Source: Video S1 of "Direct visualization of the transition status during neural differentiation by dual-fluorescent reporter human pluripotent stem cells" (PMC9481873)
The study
The authors used CRISPR-Cas9 to make human induced pluripotent stem cells with two fluorescent reporters, differentiated them into cortical neural cells in flat culture and in organoids, and used the reporters to follow differentiation in live cells.

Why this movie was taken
It is part of the basic characterization of the reporter line (clone T1, heterozygous knock-in) in 2D culture, with no drug or gene knockdown, at about neural differentiation days 14-15. Red is TagRFP made from the NEUROG2 (NGN2) locus, a marker of neurogenic cells; green is EGFP made from the TUBB3 locus, a marker of neurons. Both are joined to the marker gene through a self-cleaving P2A peptide, so colour reports expression of the gene and not the position of its protein. Yellow or orange means both signals. Single merged panel, 12 min per frame; the printed clock runs from 0:00 to 15 h 36 min. Scale bar 5 µm.

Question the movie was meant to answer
Do cells carrying either reporter divide during the recording, and what are the red and green signals in any cell that does?

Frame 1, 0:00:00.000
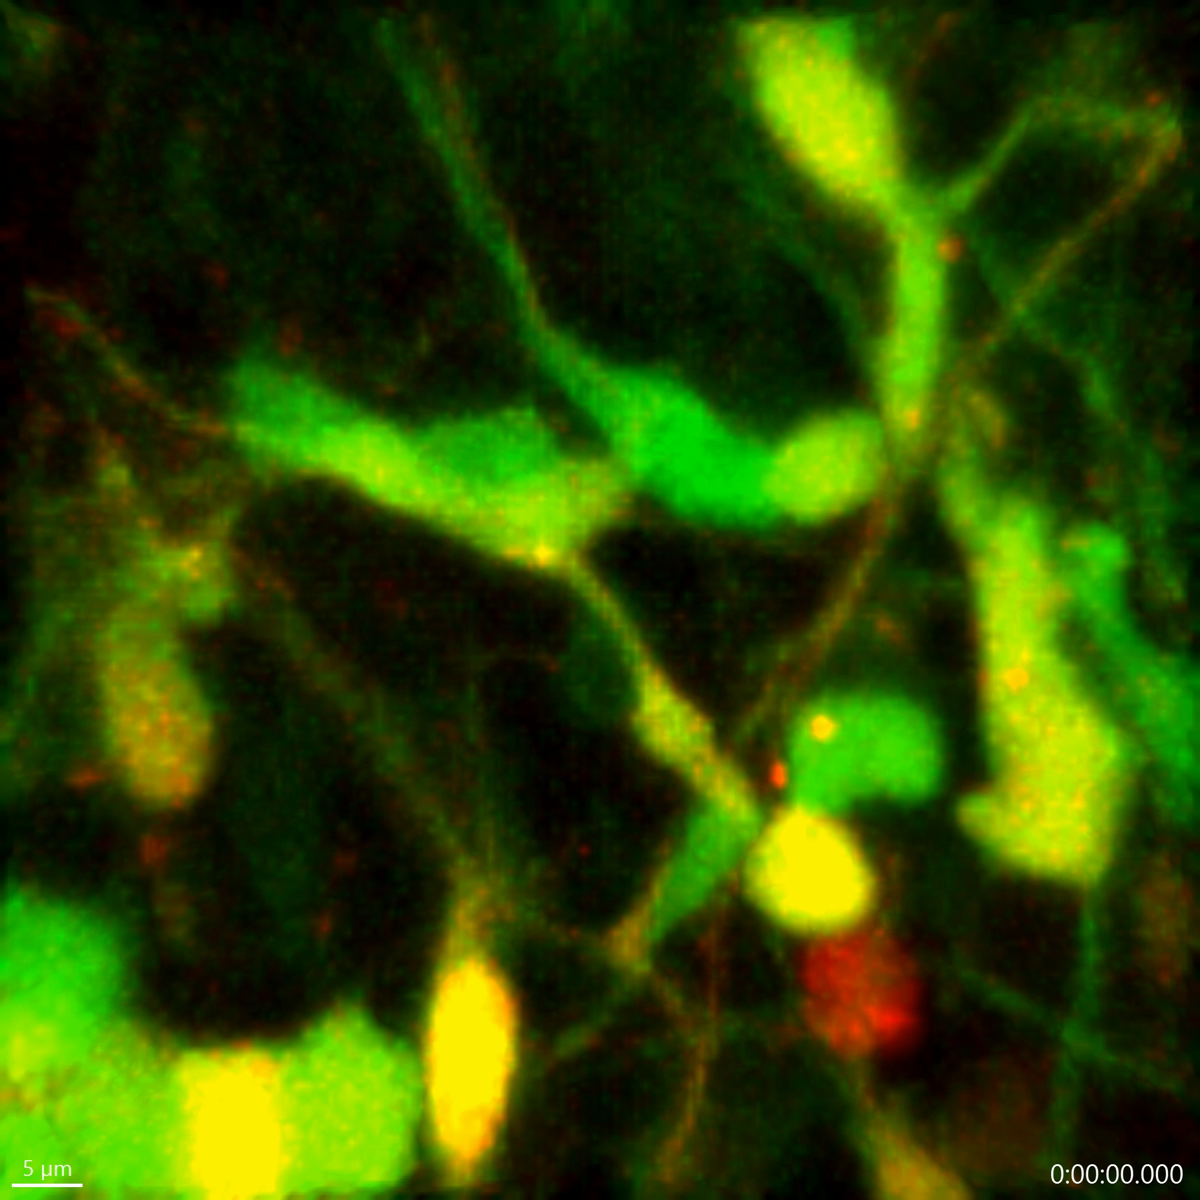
These are human iPSC-derived cortical cells at about differentiation day 14-15, when neural progenitors are giving rise to neurons. From other work, NEUROG2 is a proneural transcription factor, switched on transiently in progenitors, that activates neuronal genes and promotes cell-cycle exit; TUBB3, a neuronal tubulin, normally follows as the cell commits. P2A releases TagRFP and EGFP as separate proteins that fill the cell. Because fluorescent proteins mature slowly and persist, TagRFP probably also marks cells that have recently stopped transcribing NEUROG2. The movie asks whether any reporter-positive cell can still divide, which would mean that turning on these genes does not immediately end proliferation.

The culture is already caught across this transition. One rounded cell carries TagRFP with little EGFP, as expected early in neurogenesis, and touches a round cell strong in both reporters. Many cells carry both in varying ratios, while others are dominated by EGFP, consistent with later neurons. Several have elongated somata and long, thin processes, so they have polarized and are extending neurites; a spindle-shaped cell strong in both reporters tapers into one such process. Dark gaps may hold unlabelled progenitors. No cell is visibly dividing, and roundness alone cannot distinguish approaching mitosis from a compact or dying cell.

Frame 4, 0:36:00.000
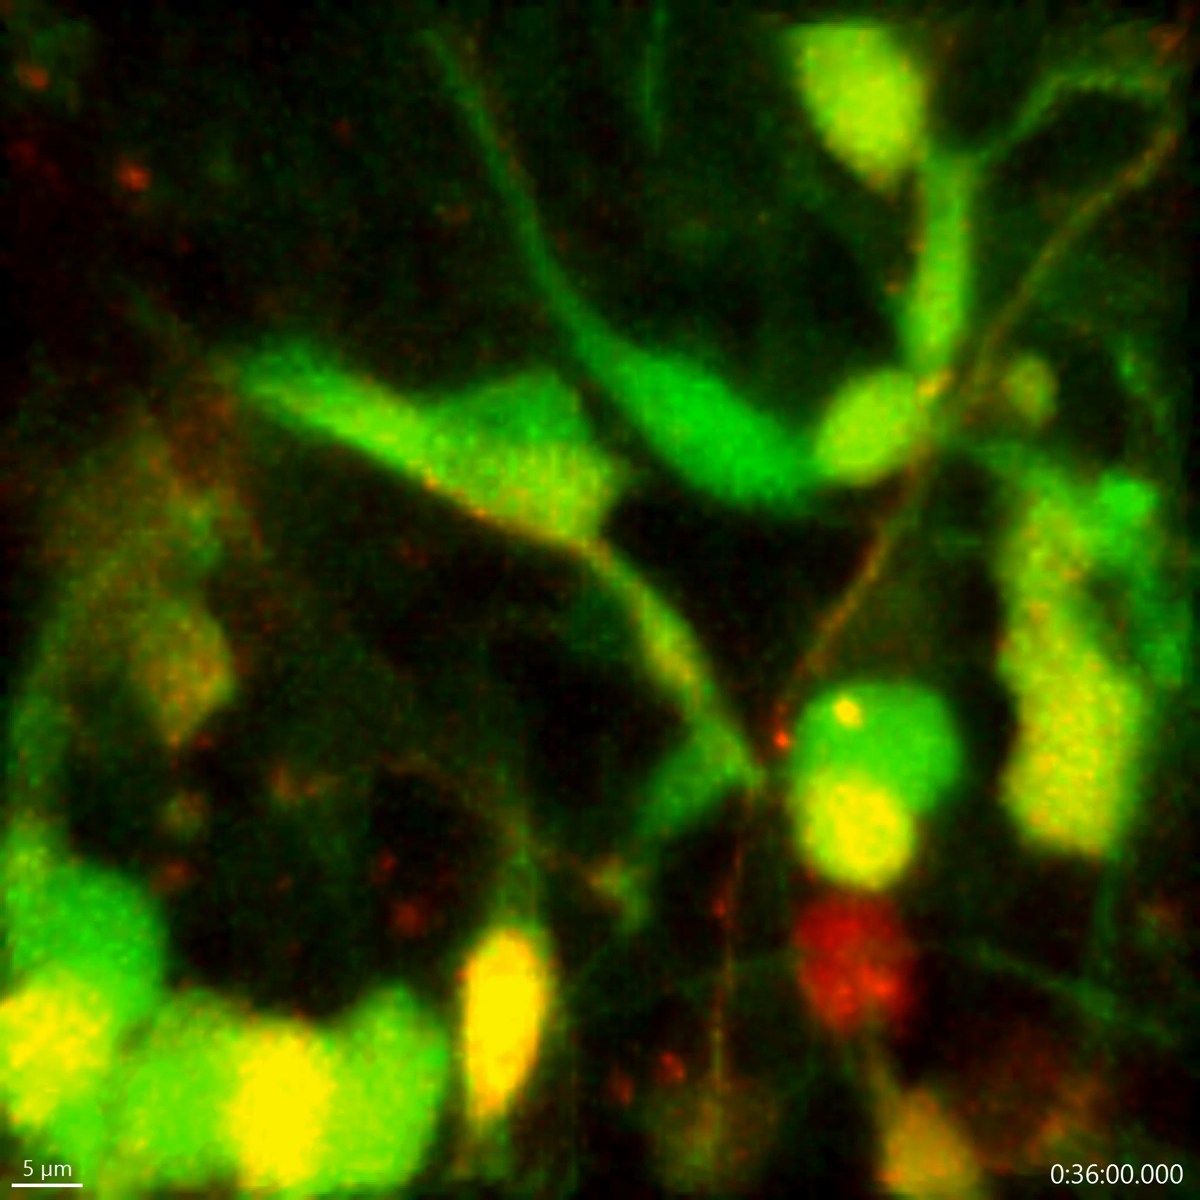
The postmitotic-looking neurons and their reporter-positive neighbours are remodelling their shapes, but none has divided in these 36 minutes. The clearest change is in the EGFP-dominated cell above the round double-positive cell: its indented lower face fills out, and the two now overlap closely. The trio with the TagRFP-dominant cell remains three cells, so this is contact or overlap in depth, not the products of a mitosis. The large elongated double-positive cell gradually withdraws a short side bulge near its base and its tapered upper end, as expected if actomyosin is reshaping a motile young neuron, though a focus shift could contribute.

Each cell broadly keeps its TagRFP/EGFP balance, as expected for stable reporters that follow gene expression over hours. A TagRFP-rich spot persists inside the EGFP-dominated cell; it may be a lysosome, since in other cells acid-tolerant red proteins build up there while EGFP is quenched. It says little about current NEUROG2 transcription.

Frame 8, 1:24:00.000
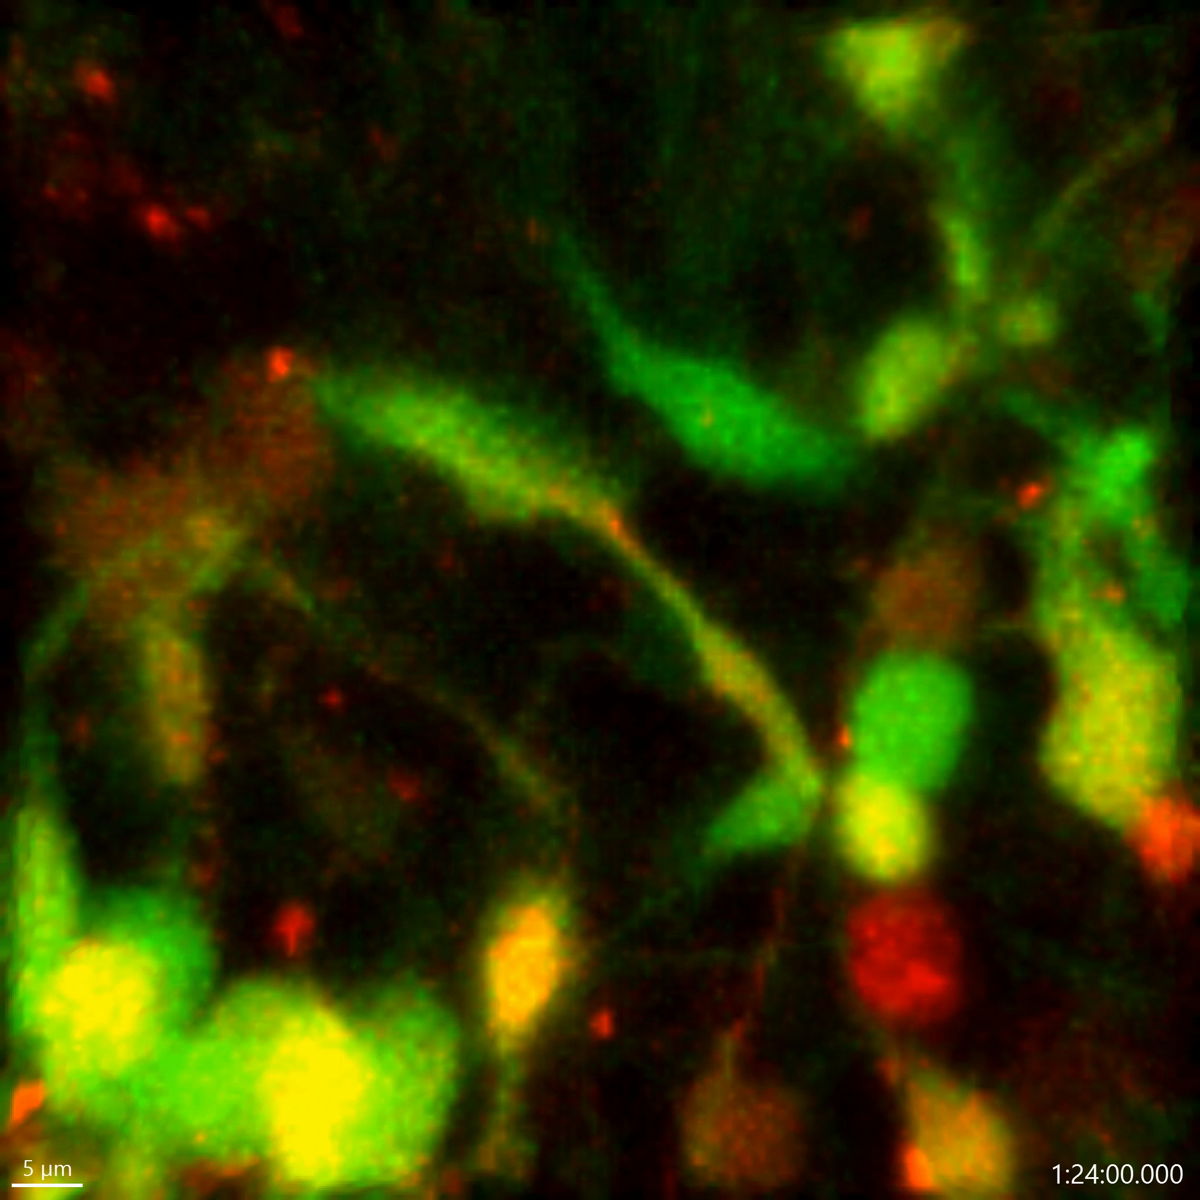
The young neurons keep reshaping, and none divides. The large elongated double-positive cell gathers its cell body into its lower half while the upper part thins to a strand, most sharply by 1:00. This extends its earlier withdrawal and fits a soma pulled along by actomyosin and microtubules, though the nucleus is unlabelled. The bipolar double-positive neuron also smooths its shoulder into a spindle, keeping its long process.

A faint TagRFP-dominant cell gradually appears above the EGFP-dominated cell, turning the trio into a column of four. It is not a daughter, since no neighbour rounds up and splits. New NEUROG2 expression is possible, but TagRFP needs time to mature, and neurites nearby, including the upper neuron's long process, fade over the same period, so a change in depth is more likely.

The TagRFP-rich spot in the EGFP-dominated cell is gone by 1:00, so it was less lasting than I suggested; a lysosome moving out of focus or overlying debris would both fit.

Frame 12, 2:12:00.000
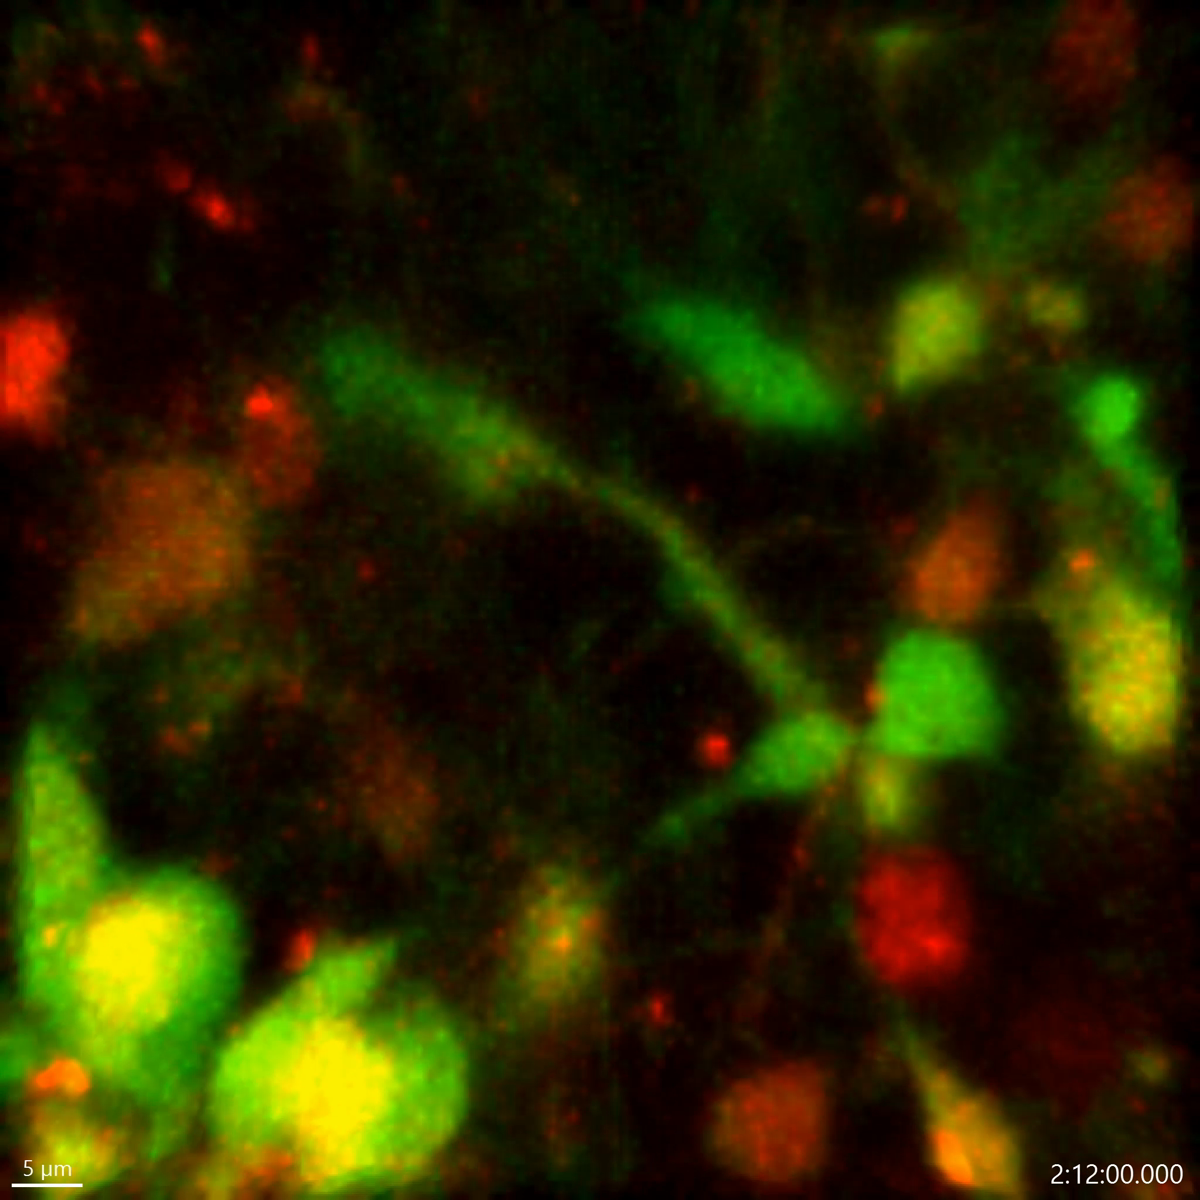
More TagRFP-dominated, earlier-looking cells now come into view among the young neurons, and still none divides. A large one with weak EGFP sharpens from 1:36, with a small, redder round body beside it; a strongly TagRFP-positive neighbour goes from nearly invisible to very bright between 1:36 and 2:12; and a fainter one appears in the central gap. Thirty-six minutes is too short to make and mature that much TagRFP. Over the same period EGFP-rich somata and neurites fade, so that total EGFP has roughly halved since the start while total TagRFP hardly changed. Cells or the imaged plane moving in depth explains this better than a shift in gene expression.

The large double-positive cell becomes a compact oval, and the EGFP-rich material above it resolves into a rounded body with its own trailing process. That is probably a second, more EGFP-dominated neuron, so some of the soma gathering I described earlier may have been two overlapping cells separating.

In the column, the round double-positive cell shrinks and dims to a wedge beneath its EGFP-dominated neighbour. No daughter appears and no fragments are seen, so it is probably slipping out of the imaged plane. Beside the column, the small EGFP-dominated cell becomes an oval with a thin process, clearest by 2:12.

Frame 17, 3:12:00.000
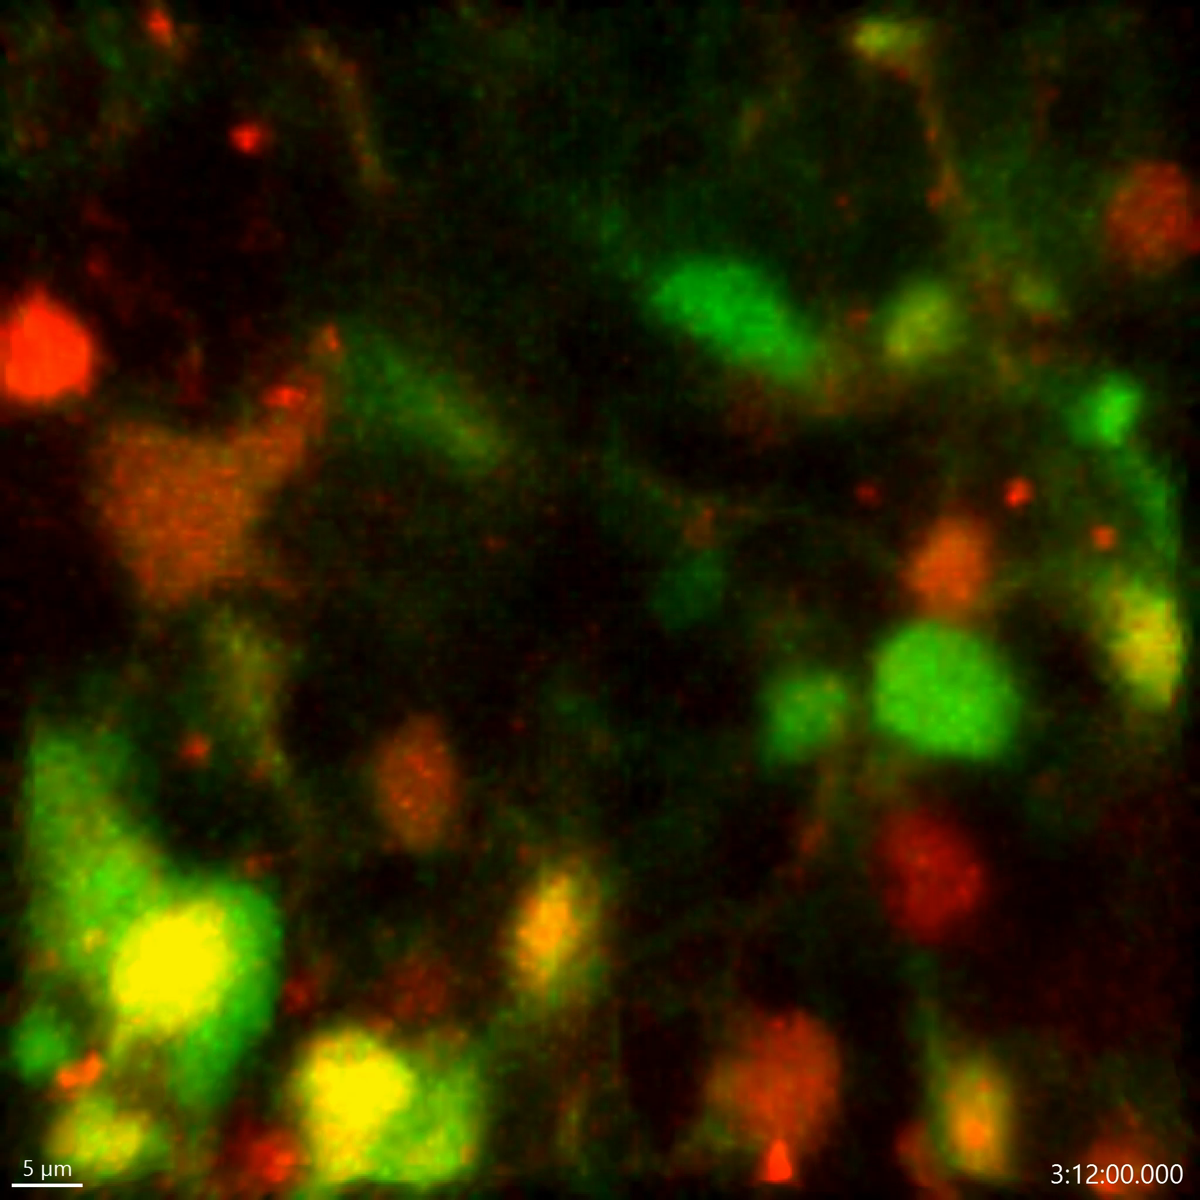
The neurons are still migrating past one another and reshaping, and no reporter-positive cell divides. At the lower edge, the bright double-positive soma and the EGFP-dominated material around it gradually resolve into side-by-side bodies. This is unlikely to be mitosis: the EGFP-rich region was there from the start, no rounding or cleavage occurs, and daughters should inherit similar ratios of the two cytoplasmic proteins. The EGFP-rich flap above them separates by 2:24 and fades.

Two TagRFP-dominated cells do the opposite: the larger meets its small round neighbour by about 2:48, and together they look like one cell with a blunt process. Overlap, or a new process reaching past the neighbour, is likelier than fusion.

The bipolar neuron's long process dims along much of its length, leaving pieces by 3:00, while its soma also weakens. Without clear tip shortening or bright beading, loss from the imaged plane is likelier than retraction or degeneration. The shrinking double-positive wedge also disappears without visible fragments.

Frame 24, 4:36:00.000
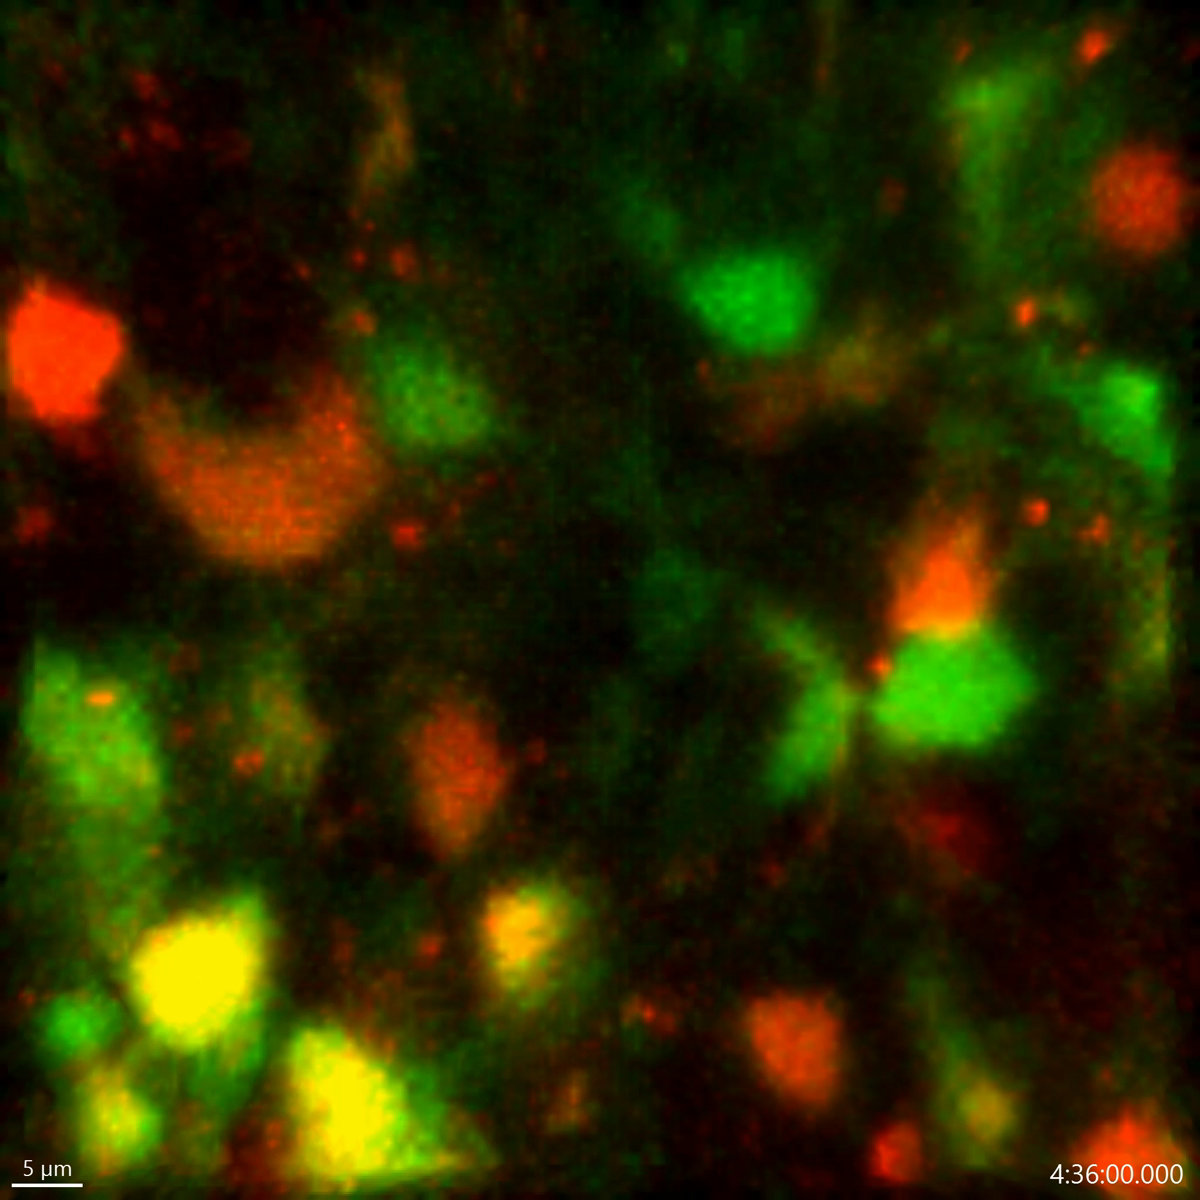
The neurogenic cells are deforming around one another, and I see no division of a reporter-positive cell. The large TagRFP-dominated cell first rounds its lower side by 3:36-4:00, then spreads sideways from about 4:12 into a crescent around a dark, rounded space. An unlabelled cell pressing into it would explain the shape, but that space could also be empty. The end of the crescent that meets the EGFP-dominated neuron stays dimmer in TagRFP and carries a somewhat lower EGFP/TagRFP ratio than the main body, as the small round neighbour did before they met. Cytoplasmic proteins should even out within one cell, so that end may still be the neighbour lying over or against it, rather than a process of the large cell.

Two EGFP-dominated neurons gather spindle-shaped somata into rounder ones, the upper one keeping its process, as expected of somata that shorten during stepwise migration. Neither goes on to split.

Beside the column, the small EGFP-dominated cell elongates, and by 4:12 a process-like extension converges on it, probably a neurite contact. The TagRFP-dominant cell on top brightens sharply at 4:36 as it abuts the EGFP-dominated cell. One 12-minute step is too fast for new NEUROG2-driven reporter, so movement into focus is likelier.

